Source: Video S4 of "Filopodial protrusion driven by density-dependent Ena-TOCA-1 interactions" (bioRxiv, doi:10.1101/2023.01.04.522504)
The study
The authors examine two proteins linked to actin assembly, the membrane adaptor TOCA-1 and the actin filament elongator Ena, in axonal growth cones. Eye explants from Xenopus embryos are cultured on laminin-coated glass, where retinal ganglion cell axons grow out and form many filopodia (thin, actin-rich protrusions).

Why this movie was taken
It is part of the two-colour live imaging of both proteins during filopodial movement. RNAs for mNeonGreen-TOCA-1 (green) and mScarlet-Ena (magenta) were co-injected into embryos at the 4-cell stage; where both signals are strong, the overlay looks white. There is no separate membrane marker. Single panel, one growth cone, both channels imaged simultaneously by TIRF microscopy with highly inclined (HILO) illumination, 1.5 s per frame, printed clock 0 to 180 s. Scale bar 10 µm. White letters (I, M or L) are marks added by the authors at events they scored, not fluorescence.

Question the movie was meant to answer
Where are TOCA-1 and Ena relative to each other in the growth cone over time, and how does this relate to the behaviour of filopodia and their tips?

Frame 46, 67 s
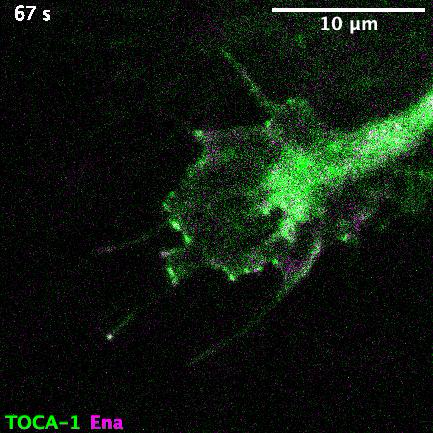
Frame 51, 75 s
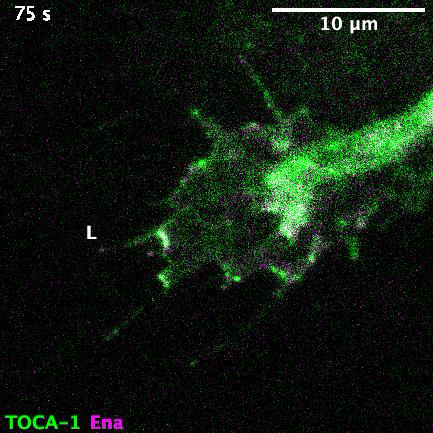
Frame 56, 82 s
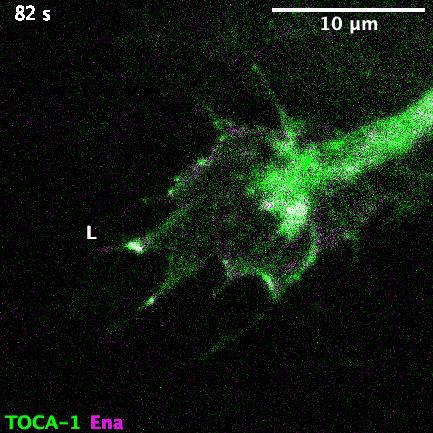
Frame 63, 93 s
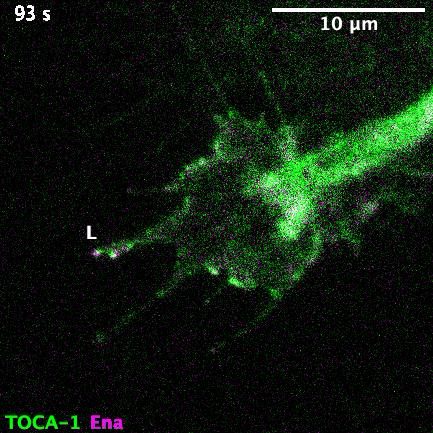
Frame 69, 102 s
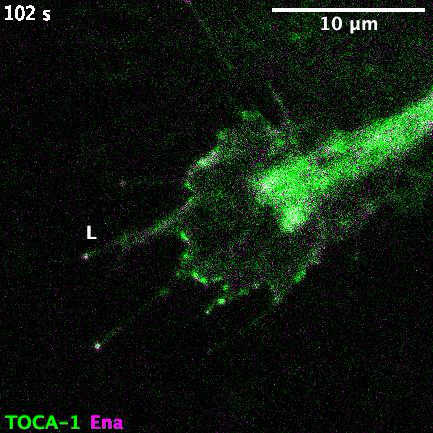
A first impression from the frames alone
A margin crescent of TOCA-1 and Ena narrows, rides along an existing filopodium and reaches its still tip just as that tip starts to extend. The frames show separate edge spots becoming a mixed crescent by about 72 s, contracting to one compact spot at 79-81 s, and moving outward along the shaft to meet the tip at about 88-90 s. The tip had stayed put while the margin advanced. It begins to gain length within a few seconds of contact, extends about 1.8 µm by 111 s, and stalls near the time TOCA-1 drops. The authors' L covers lamellipodium catching up with a filopodium, but the concave-edge to spot to tip sequence suggests an inherited tip complex rather than one assembled anew at the tip. Delivery of molecules is inference; local re-recruitment at each new position would look similar.

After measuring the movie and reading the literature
Edge cluster overtakes stalled filopodium, already reported by authors
In one event, a bright patch of two actin-linked proteins at a growth cone's edge shrinks to a spot, rides out along a stalled thin protrusion and reaches its tip as growth restarts, which is real but is an event the authors already show, and only a small part of the patch's signal ends up at the tip.

Whether carried molecules restart the tip cannot be tested in this movie. It would need photoconversion, and a lag measured over many events. The one check available elsewhere, in Video S1, went against TOCA-1 arrival being required.

A growth cone advances partly by filling the space between filopodia with a thin veil. In this one event the veil's edge carries TOCA-1 and Ena. Two edge pieces join by 72 s into a crescent about 2.1 um long and shrink to a 1.1 um spot at 81 s. The crescent lies in a notch between the long filopodium and a short Ena-tipped projection, whose spot is swallowed as the notch closes. A closing web would shorten its edge in this way, but that is inference, since there is no membrane marker. The spot then moves outward at 0.2-0.3 um/s and is drawn out because its front outruns its rear.

The old tip is still from 45 to 86 s. The front meets it at 88.5-90 s, and extension starts at 89.5 s (95% 87.5-90.5), covering 1.8 um. A different tip measure gives 86 s, before contact, so the order is unresolved. At the stall, about 111 s, TOCA-1 falls by more than half within two frames while Ena persists.

The cluster's signal, though noisy, does not fall before contact. That suits carriage, but re-recruitment would look the same. Afterwards roughly 15-25% of the TOCA-1 signal and 20-35% of Ena sit at the tip. The rear part stays where a side filopodium then emerges. The cluster is divided, not handed over whole.

In S1, which has a membrane marker but no labelled Ena, TOCA-1 rides a veil front along one filopodium. The tip restarts with the leading spot still about 1 um or more behind and no clear rise at the tip. An earlier veil stopped about 3 um short, and no extension followed. A second candidate in the main movie had no continuous track.

The source paper contains the finding. Fig. 5A box ii is this event: crescent, spot, drawn-out cluster with an arrow toward the tip, restart and side initiation. The text reports puncta moving from the advancing lamellipodium to the tip as extension resumes, with 20 pooled re-extensions. The published version has 32 and says the joining lamellipodium or filopodium provides the missing proteins. What remains is notch geometry, the rough share at the tip and the S1 restart, each from one event.

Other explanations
Likelihoods overlap because several can hold together.
1. Carried (inherited) TOCA-1/Ena complex restarts the tip. For: smooth track, signal not falling before contact, coincidence. Against: only a minority reaches the tip; S1, 1 restart without TOCA-1 contact; order unresolved. About 0.3.
2. Local re-recruitment at each new edge position. For: S1 spots sit on the veil front; rear part is lost quickly. Against: nothing decisive. About 0.45; not separable from 1 here.
3. Restart set by veil, actin or membrane arrival, proteins as passengers. For: S1, one restart near a veil and none after an earlier veil that stopped about 3 um short. Against: TOCA-1 loss coincides with stall, and overlap precedes tip speed in the authors' pooled data. About 0.35.
4. Chance coincidence: one event cannot exclude it; the authors' 20 pooled re-extensions are aligned on restarts, so they do not count arrivals without restart. About 0.1.
5. Optical or bleaching artefact: about 0.02. Simultaneous channels, slow bleaching; preprint Fig. S2 legend reports almost no bleed-through in the 568 channel.

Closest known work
Nearest: PMC11006392, the published version of the source (passages opened). Same event type and figure; 17 of 32 re-extensions follow a lamellipodium catching up, and missing proteins "were provided by the joining lamellipodium or filopodium". Left as new after it: only notch geometry, the rough share reaching the tip, and the S1 restart, one event each.
PMC5651867 (passages opened): myosin X clusters by lateral movement at the edge, starts filopodia and supports second extensions. Different protein; restart from a tip adhesion with a change of direction.
PMC4167701 (passages opened): lamellipodium advances along a filopodium shaft and overruns its integrin adhesion. Not tip proteins; no tip restart in the passages read.
Cheng and Mullins 2020: not found by search; known here only as cited by the source.

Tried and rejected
Second full case on the lower filopodium: a margin cluster runs outward until about 86 s and fades near 6.8 um; the tip beyond (9.7 um) dims after about 72 s and is bright again at about 94 s near 10.4 um. No continuous streak joins them: 0 of 1, counts neither for nor clearly against.
The authors' earlier L event on the lower filopodium (Fig. 5A, 18 s panel) was viewed but contact and restart were not measured.
Edge-threshold and first 2D tip tracking were confounded by the incoming cluster; peak tracking can still hop to the cluster front, so order is not claimed.
Curvature sensing as the cause of the crescent: S1 shows TOCA-1 on concave and other edges; no curvature test was made.
In S1 distances are projected on the image's vertical axis, from one filopodium.

